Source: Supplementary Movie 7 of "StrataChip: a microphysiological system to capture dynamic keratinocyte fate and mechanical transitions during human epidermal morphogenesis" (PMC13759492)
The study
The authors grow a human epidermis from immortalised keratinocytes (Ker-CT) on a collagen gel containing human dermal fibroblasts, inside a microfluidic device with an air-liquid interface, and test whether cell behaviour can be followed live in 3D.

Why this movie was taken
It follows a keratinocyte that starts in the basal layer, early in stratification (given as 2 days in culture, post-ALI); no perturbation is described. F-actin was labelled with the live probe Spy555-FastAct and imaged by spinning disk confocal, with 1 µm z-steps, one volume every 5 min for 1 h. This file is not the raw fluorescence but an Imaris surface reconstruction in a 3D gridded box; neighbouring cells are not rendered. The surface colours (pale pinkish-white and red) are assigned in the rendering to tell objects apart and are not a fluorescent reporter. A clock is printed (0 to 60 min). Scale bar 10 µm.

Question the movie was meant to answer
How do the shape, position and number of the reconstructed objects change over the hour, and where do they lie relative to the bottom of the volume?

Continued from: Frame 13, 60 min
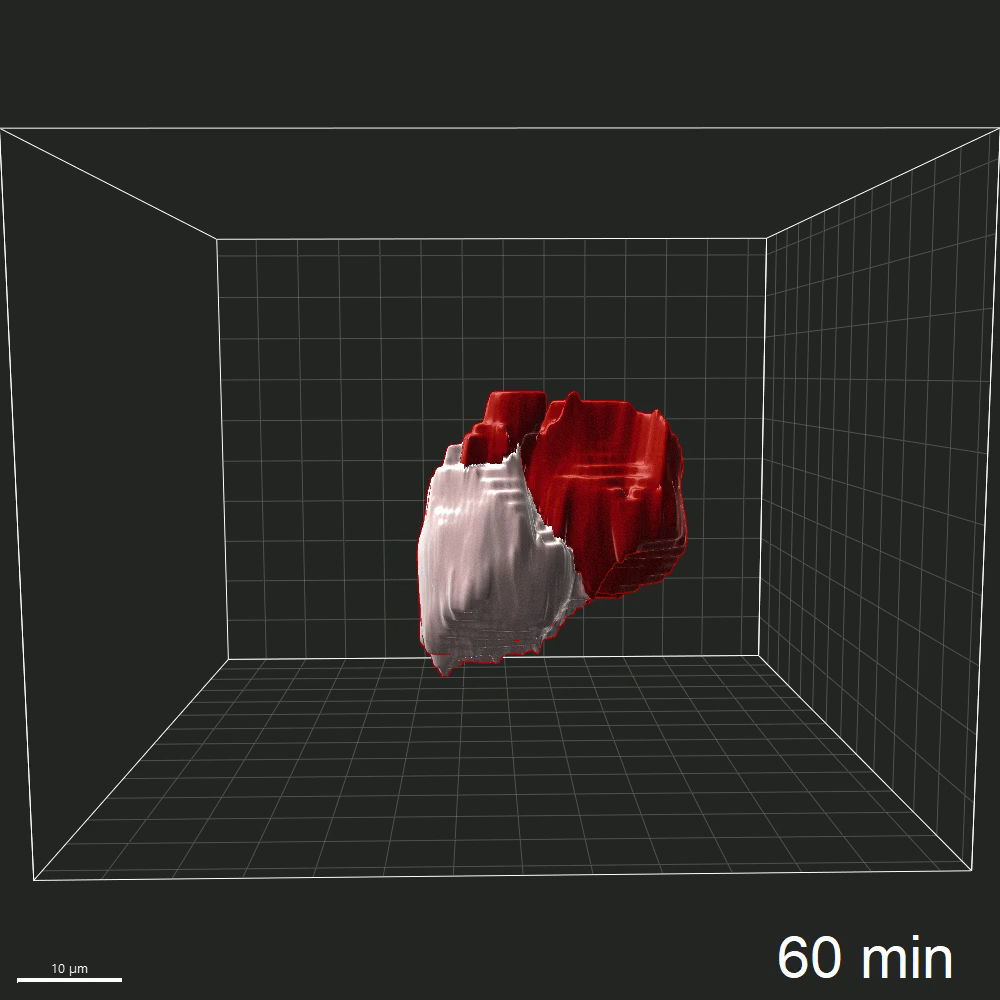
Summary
In this young human epidermis, basal keratinocytes renew their layer by dividing and supply the layers above through delamination or by placing a daughter higher. The tracked cell divides within the hour. At 0 min it is one block-like cell with a broad, low underside. By 10 min its flanks smooth, and from 10 to 40 min it bows outward and rounds into a dome, probably as cortical actomyosin prepares it for mitosis. Its apparent climb of about 4 µm between 10 and 20 min is matched largely by a rise of the basal actin line in the raw F-actin section of the same cell (Supplementary Movie 6), so the cell does not leave the basal layer. The cap seen from 25 min is mostly overlying tissue merged into the object. Between 40 and 45 min the cell stretches from about 26 to 30 µm and a deep oblique cleft forms, fitting anaphase and cytokinesis. From 50 min two daughters are reconstructed, still pressed together, and the raw section shows their actin-lined interface closing by 55 min. By 60 min the pair shortens to about 26 µm and tilts, one daughter basal and her sister leaning over her, above a neighbour. Chromosomes, adhesions and fate are not labelled, so these mechanisms are inferred from shape and F-actin.

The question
The movie answers the shape and number parts clearly, and position partly. One compact cell (0–40 min) becomes a two-lobed body at 45 min and two adjoining daughters from 50 min. Relative to the bottom of the volume, the cell's underside rises roughly 6 µm by 25 min, then holds. The floor of the box is not the basement membrane: the tissue itself drifts upward, and the cell stays on the basal actin line until it divides. Afterwards the reconstructed lower daughter's base moves partway back down and her sister's lies about 6 µm higher at 60 min. In the raw section the lower daughter stays on the basal line without descending, while the upper daughter's underside is about 9 µm above it. This is an oblique division that lifts one daughter largely off the basal surface in that plane. The authors call it an asymmetric division; the daughters' positions are unequal, but their fates are not shown.

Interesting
First, the apparent rise before division is a warning about reading height in an isolated reconstruction. The cell's underside keeps its relation to the basal actin line while both move. Confidence is high that drift contributes, moderate that there is no separate partial release. Labelled collagen and paxillin would test it.

Second, the pair becomes more tilted after cleavage: the line joining the daughters' centres goes from about 20–25° at 50 min to roughly 30–40° at 60 min. Division angle is adjusted late in mouse epidermis, toward perpendicular when the upper daughter loses basal contact (PMC6959978), and oblique divisions also occur in human skin equivalents (PMC4783901). Confidence is moderate for the changing tilt, low for regulation. H2B and membrane labels, faster imaging and a keratin 10 reporter followed for a day or more could link angle to fate.

Third, a neighbour occupies the basal space under the rising daughter from 45 min and spreads further by 60 min. It might help push that daughter upward, or simply fill space she vacates. Confidence is high that it lies there in the section, low for cause. Many divisions reconstructed with their neighbours, plus ablation of the neighbour beside the cleft, would test this.

